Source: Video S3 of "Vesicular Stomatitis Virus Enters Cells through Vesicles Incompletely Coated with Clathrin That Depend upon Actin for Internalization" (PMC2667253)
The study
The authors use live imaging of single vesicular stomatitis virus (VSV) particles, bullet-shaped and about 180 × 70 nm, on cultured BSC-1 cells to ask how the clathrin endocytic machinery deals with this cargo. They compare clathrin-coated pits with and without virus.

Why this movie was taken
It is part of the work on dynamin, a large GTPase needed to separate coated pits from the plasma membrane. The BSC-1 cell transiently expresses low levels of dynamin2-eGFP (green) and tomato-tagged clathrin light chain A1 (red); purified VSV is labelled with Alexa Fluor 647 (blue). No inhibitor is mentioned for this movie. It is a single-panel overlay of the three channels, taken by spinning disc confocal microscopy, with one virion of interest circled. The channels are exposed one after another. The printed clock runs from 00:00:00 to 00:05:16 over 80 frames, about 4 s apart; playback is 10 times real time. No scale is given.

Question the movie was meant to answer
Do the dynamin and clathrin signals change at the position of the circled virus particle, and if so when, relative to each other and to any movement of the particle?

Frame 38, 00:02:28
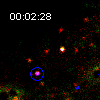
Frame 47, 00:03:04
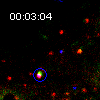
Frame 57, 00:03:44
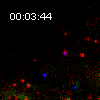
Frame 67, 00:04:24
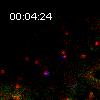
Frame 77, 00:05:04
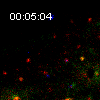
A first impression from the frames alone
The uncoated virion moves against the inward drift of the surrounding cell surface. Seen: from about 196 to 264 s the bare virion moves back toward the cell edge by roughly one particle width. Over the same interval the virion nearer the margin and its neighbouring pit move inward by a comparable distance. While the coat was growing, the circled particle and its neighbours shifted broadly the same way. After 264 s it drifts with them again. Inference: the particle uncoupled from the cortex when it lost its coat, which supports internalisation better than the jump alone. The notes treated this movement only as a small displacement. Alternatives are a failed pit releasing a surface virion, or local variation in cortical flow.

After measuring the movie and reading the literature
Uncoated virus slides along, not towards, cell edge
In this one movie, the one circled virus slid sideways along the cell margin after losing its clathrin coat and did not move back towards the edge, and a second uncoated virus did not behave the same way, so movement against the surface drift is not good evidence that it had entered the cell.

Two tests come first. The acid-quench test, the only one that would show whether the virion is inside, cannot be run on these data. The flow-subtraction test was run and does not establish the claim: 7 of 41 virus-free pit tracks at some time show residual motion as large as the circled virion's (4 of 34 with cleaner tracks), and only one of the two virions that lost their coats shows it.

What is seen is a real movement of one particle. Clathrin and dynamin collapse at the circled virion between frames 46 and 51. From frames 50-53 to 62-66 it shifts 5.9 px right and 3.0 px up, well above localisation error. But the margin itself runs to the upper right. Resolved against it, the motion is 6.6 px along the edge and 0.7 px inward. Upward on the screen was read as outward. What survives is weaker: the virion does not follow the 3.7-4.5 px inward motion of particles to its upper right, while two of three pits to its lower left slide sideways as it does.

After subtracting local flow, 4.3-4.8 px per 10 frames remain, nearly all along the margin. This begins about 20 s after coat loss; the window spanning coat loss gives 0.8 px. Against my reading, the residual survives every flow model tried, and under uniform flow only 2 of 34 pits, or 1 of 16 with strictest linking, match it.

The comparison virion nearer the margin is unsuitable: it had its own dynamin burst and lost its coat by frame 46, yet moves like the pits. Conversely a third virion, never stably coated but dim, has residuals up to 4.4 px, mostly outward. Drift-relative motion does not sort uncoated from never-coated virions here.

In other movies motion against drift was not tested. Plain displacement after coat loss was clear in 1 of 4 opened, the auxilin movie. Virions held by dynasore drift only a few px where tracking held.

The paper already defines internalisation by displacement after coat disassembly. Figure 3A shows this event, but its last tile resembles frames near 71-76, so it appears to omit the interval at issue. Later VSV work and dengue work describe movement linked to coat loss.

Verdict: a real, modest sideways displacement of one virion, of a kind the authors already use. Movement towards the edge, uncoupling at coat loss, and added support for entry are not supported. Entry remains plausible from the dynamin burst and coat loss; its cause and location are untested.

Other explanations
1. Internalised vesicle uncoupled from cortical flow. That V1 is internalised: about 0.5, mainly from the dynamin burst and coat loss. That this motion itself shows it: about 0.15. For: residual rises after coat loss. Against: no change at coat loss itself; only 1 of the 2 uncoated virions shows it. V2 had its own dynamin burst (about 3,200 at frames 40-41, 325 at 43), lost its coat by frame 46, and shows residuals typical of pits. The reader's 'coupled' comparator is therefore itself uncoated.
2. Surface virion released by a failed pit (about 0.25). For: V3, never stably coated, has a residual as large (up to 4.4 px, 3.5-4.3 px outward). Clathrin reappears about 2 px from V1 from frame 62, which could be a new pit or endosomal clathrin. Against: full dynamin burst and abrupt loss. V3 is dim, its track less certain, and where it lies is unknown.
3. Local variation in cortical flow (about 0.3, overlaps the best explanation). For: left-hand pits go right, upper-right pits go inward. Against: no flow width tried absorbs V1's motion.
4. Measurement artefact (about 0.1): sequential channels and only 4-5 reference pits per window, but localisation error is far below the shift.
Probabilities are judgements and not exclusive.

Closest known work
Nearest: PMC2667253 (source, passages opened). Same: displacement after coat loss used as the sign of uptake. Different: no comparison with neighbouring pit drift found. PMC2947997 (passages opened): same virus and cells; abrupt movement into the cell, then coat loss, then active transport. PMC2592694 (dengue, passages opened): clathrin disappears, then rapid movement to the perinuclear region; faster and directed, unlike this slow sideways shift. PMC2777510 (review, passages opened): surface viruses diffuse, drift with actin flow or are confined, so slow motion is not diagnostic of uptake. PMC2518865 (HPV16, search abstract only, not opened): actin-linked surface transport. Left as new: only the flow-subtracted track of one virion, which came out inconclusive.

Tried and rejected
Outward recoil after the inward jump: V1 moves inward 3.4 px between frames 42-46 and 50-53 but does not return outward along the normal; rejected. Flow width (15, 25, 40 px, uniform) and pit-link strictness were varied: the along-margin direction held throughout; rank varied from 7 of 41 to 1 of 16. With the strictest links only one V1 window could be computed. Automatic circle detection failed in most other movies, so manual seeds were used; some tracks (S2 B, S4 lower) jump and were not used. Fig 3A's last tile was compared by eye only, as figure pixels were not available to the script.

